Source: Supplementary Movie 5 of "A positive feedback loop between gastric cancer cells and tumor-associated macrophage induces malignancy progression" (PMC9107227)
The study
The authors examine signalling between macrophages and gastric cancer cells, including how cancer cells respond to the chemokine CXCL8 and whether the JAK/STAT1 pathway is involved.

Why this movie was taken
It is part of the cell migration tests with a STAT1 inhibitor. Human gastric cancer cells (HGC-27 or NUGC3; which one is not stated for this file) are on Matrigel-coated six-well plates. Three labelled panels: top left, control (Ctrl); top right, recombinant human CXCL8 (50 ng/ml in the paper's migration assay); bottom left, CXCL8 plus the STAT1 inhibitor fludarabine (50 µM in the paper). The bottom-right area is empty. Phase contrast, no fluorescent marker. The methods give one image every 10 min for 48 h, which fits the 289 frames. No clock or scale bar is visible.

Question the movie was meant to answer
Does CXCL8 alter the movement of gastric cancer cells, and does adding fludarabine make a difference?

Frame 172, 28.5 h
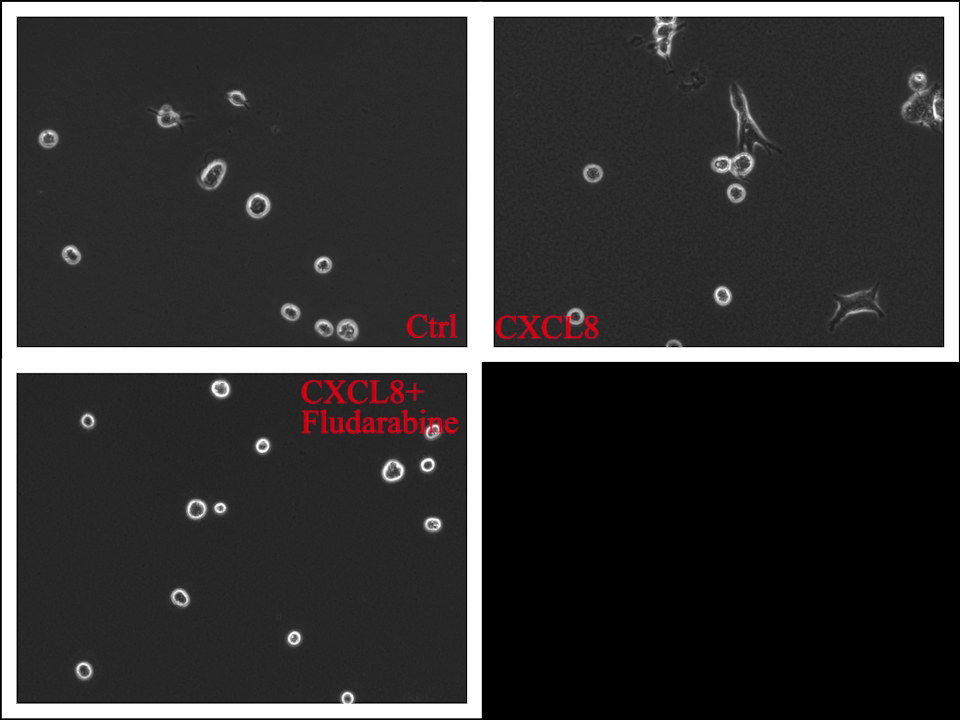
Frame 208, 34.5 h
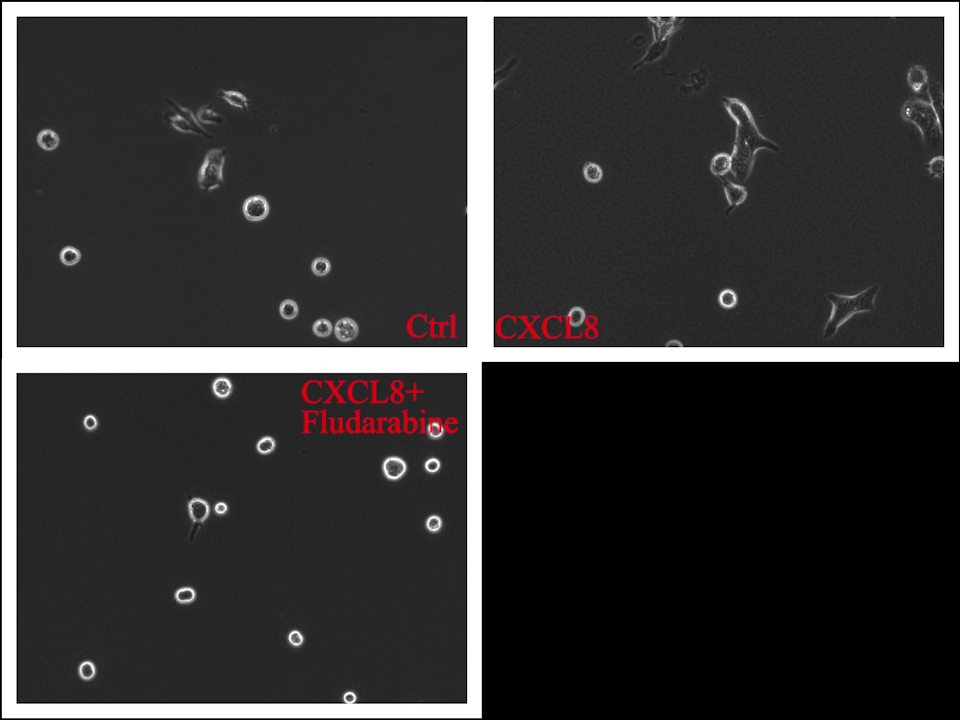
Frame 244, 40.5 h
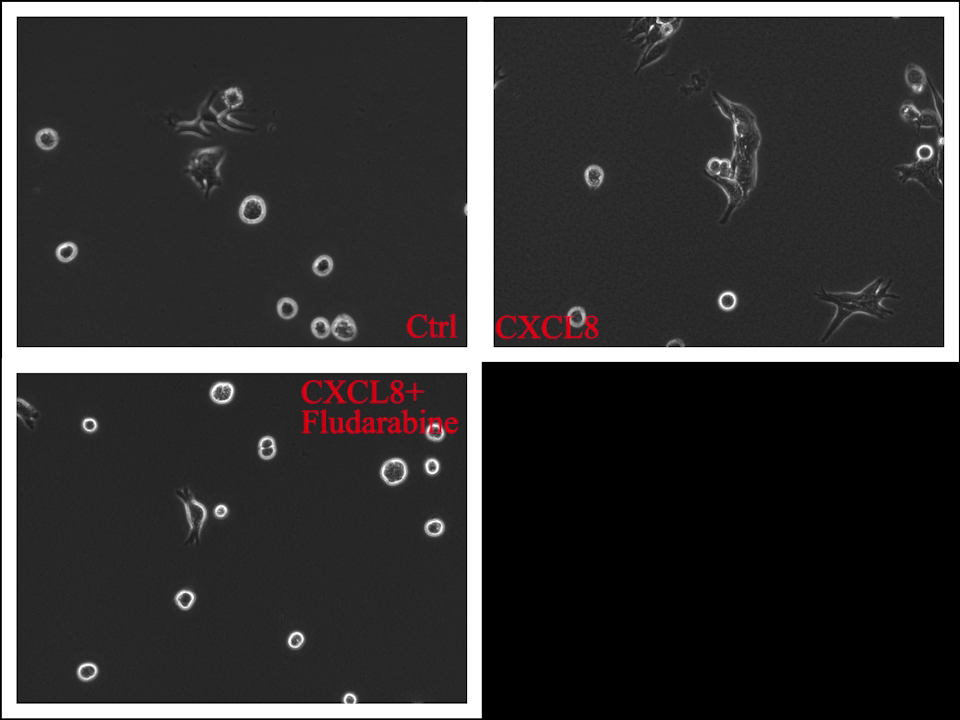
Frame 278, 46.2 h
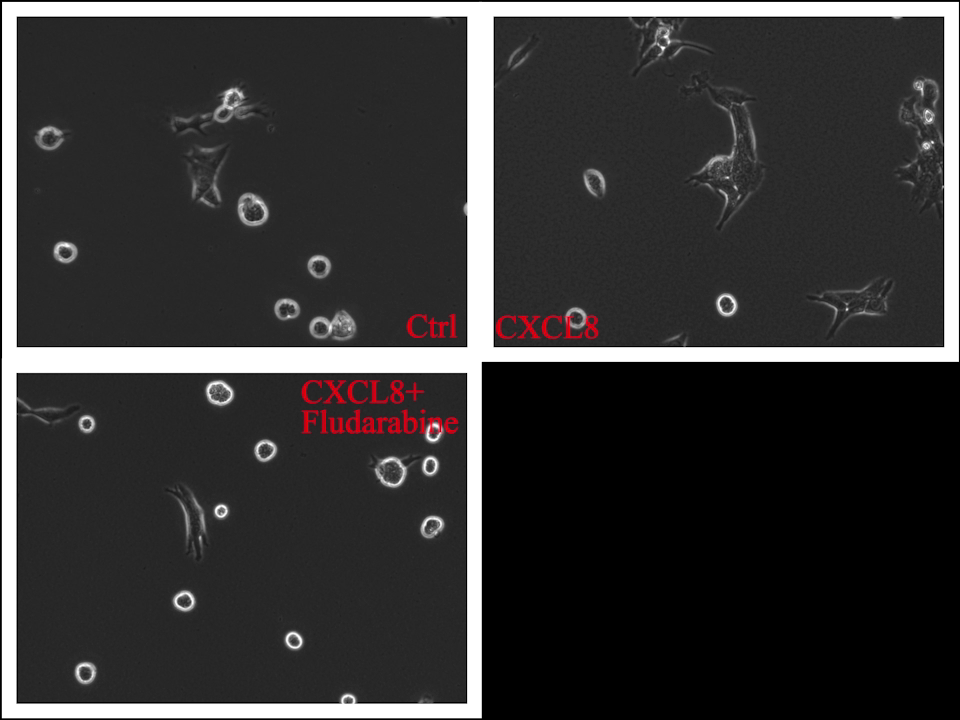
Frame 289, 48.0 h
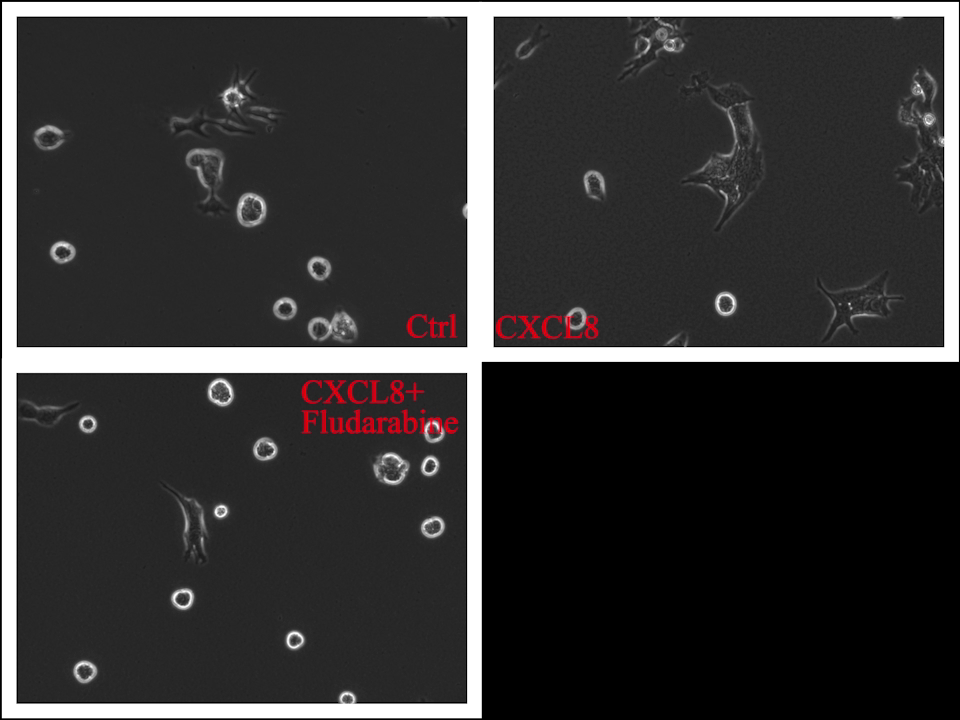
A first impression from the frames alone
One cell group reaches, and may anchor on, residue shed hours earlier by another cell. Seen: the roaming cell leaves a crumpled dark patch by about 23 h and moves off. At 31.5-32.8 h the tip of the central structure's upper arm bends toward that patch, then pulls back by 34-38 h. It extends again and touches the patch by about 42.5-43.8 h. The arm then stays there to 48 h, flattening into a foot at the patch and thinning behind it, while the patch hardly moves. The notes record the arm thinning but not this contact. Established: migrating cells can leave integrin-rich membrane, migrasomes or modified matrix that other cells adhere to or follow. Inference: a CXCL8-stimulated cell's trail may give a later cell a foothold, so one early mover could help its neighbours spread. It is a single case, and chance growth in that direction remains possible.

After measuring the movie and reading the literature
Cell arm touches matrix gathered by another cell
One cancer cell pulled in its trail and some surrounding gel, left a dark clump, and about 19 hours later one neighbour's arm touched the clump and stayed, but arms held plain gel as long, so the clump was not shown to act as a foothold.

What could not be tested comes first: what the patch is made of, whether it steers arms, and whether touching it helps a cell spread. There is one arm, one patch and no label.

The contact itself is real. In the CXCL8 panel a roaming cell leaves a dark trail, turns back, and the trail shortens beneath it into a crumpled patch abandoned at 22-24 h. A spreading neighbour's arm comes within 14 px at about 31 h, withdraws, grows again, and closes a visible gap at 42.3-42.5 h. It stays to 48 h. The source figure names these fields NUGC3.

The patch is probably not just shed membrane. While the roaming cell sat over its trail, 21 of 46 nearby texture windows moved at least 1 px toward it and one moved away; around two static control cells the inward counts were 1 of 81 and 0 of 55. The movement reached places with no visible trail, so the cell was hauling in gel. Trail points moved much farther, 15-18 px, so a separate strand was gathered too. That the patch is largely gel is an inference.

The foothold idea fares less well. Both measurable tips on plain gel stayed longer (10.0 and 7.5 h within 8 px) than the patch tip (5.8 h, cut off by the movie's end). A third tip stayed 3.0 h but was still advancing late in the movie. After drift correction, the patch moved toward the arm mainly before visible contact and hardly afterwards. Plain matrix south and west of it shared the sideways motion, but not all of the downward motion, and matrix to the north did not match. Pull through the gel fits best; a thin unseen filament is not excluded. Little added pull after contact does not rule out adhesion.

Across all nine panels of three NUGC3-like movies I recognised four residues; another cell held one of them. One residue is in the untreated control, so residue is not specific to CXCL8. No second case was found in the two other movies. A tip also met a debris dot in one of them.

The paper reports distances, tracks and invasion, not residue or contact. Known work already shows followers using breast cancer cells' trails, cancer cells adhering to fibroblast tracks, cells drawn back to footprints, and attraction through Matrigel by traction. What is left is one NUGC3 instance of gathered gel later met by a neighbour's arm: contact confirmed, gel gathering measured, anchoring and guidance unproven.

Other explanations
(1) Shed adhesive membrane as preferred foothold (about 15%). For: the contact is real and held; known in other cells. Against: 2 of 2 plain-gel tips dwell as long; no added pull on the patch after contact; only 1 of 4 residues was held by another cell. Not excluded: adhesion need not add pull.
(2) Mechanical guidance by compacted gel or strain (about 12%, the novel case). For: gel was gathered and the patch moved toward the arm before contact. Against: one arm that already lay on that side (tip bearing 107-136 degrees, patch 137); the first approach missed; steering was not tested.
(3) Chance of direction with ordinary dwelling: this is the steering part of the best explanation and cannot be excluded.
(4) Thin unseen filament joined before frame 255: could explain the patch motion; plain matrix south and west also moved, which it would not explain. Not excluded.
(5) Drift, focus or compression: unlikely; far windows agree to 0.03-0.12 px in the key intervals (0.27 at worst, 216-234), and control cells show no inward motion.

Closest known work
Nearest: PMC9091308 (opened, passages read): MCF10CA breast cancer cells leave hyaluronan- and vesicle-rich trails that promote follower cells. Same: cancer cell using a cancer cell's leavings. Differs: labelled trails, whole-cell following, with tests; no gathered gel clump. PMC10431708 (opened, passages): fibroblast beta5-integrin tracks are potent adhesion cues for cancer cells; differs in maker and in proof. PMC8257581 (opened, passages): long-lived footprints attract cells back and aid spreading; resembles the roaming cell turning back. PMC9424768 (opened, passages): smooth muscle cells on Matrigel with collagen attract each other by traction; no clump. PMC11118126 and PMC5668372: abstracts only. Left as new: one NUGC3 instance in which gathered trail and gel is later met by a neighbour's arm.

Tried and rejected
Tracking the thin strand at (668,72) failed. Pre-spreading 'low' and 'left' dwell values were round cells and were discarded; the upper tip after frame 255 is bounded by a software cut, so crops are the better evidence. The 'left' tip after spreading dwelt only 3.0 h within 8 px, shorter than the patch tip, but it was still advancing late in the movie, so it is not counted among the two. Patch as a load-bearing anchor: not supported. CXCL8-specific residue: not supported, as Ctrl has a loop. My first 17-point gel test mixed in trail and a cell edge and was replaced by 46 windows with two control cells. No conversion to micrometres.

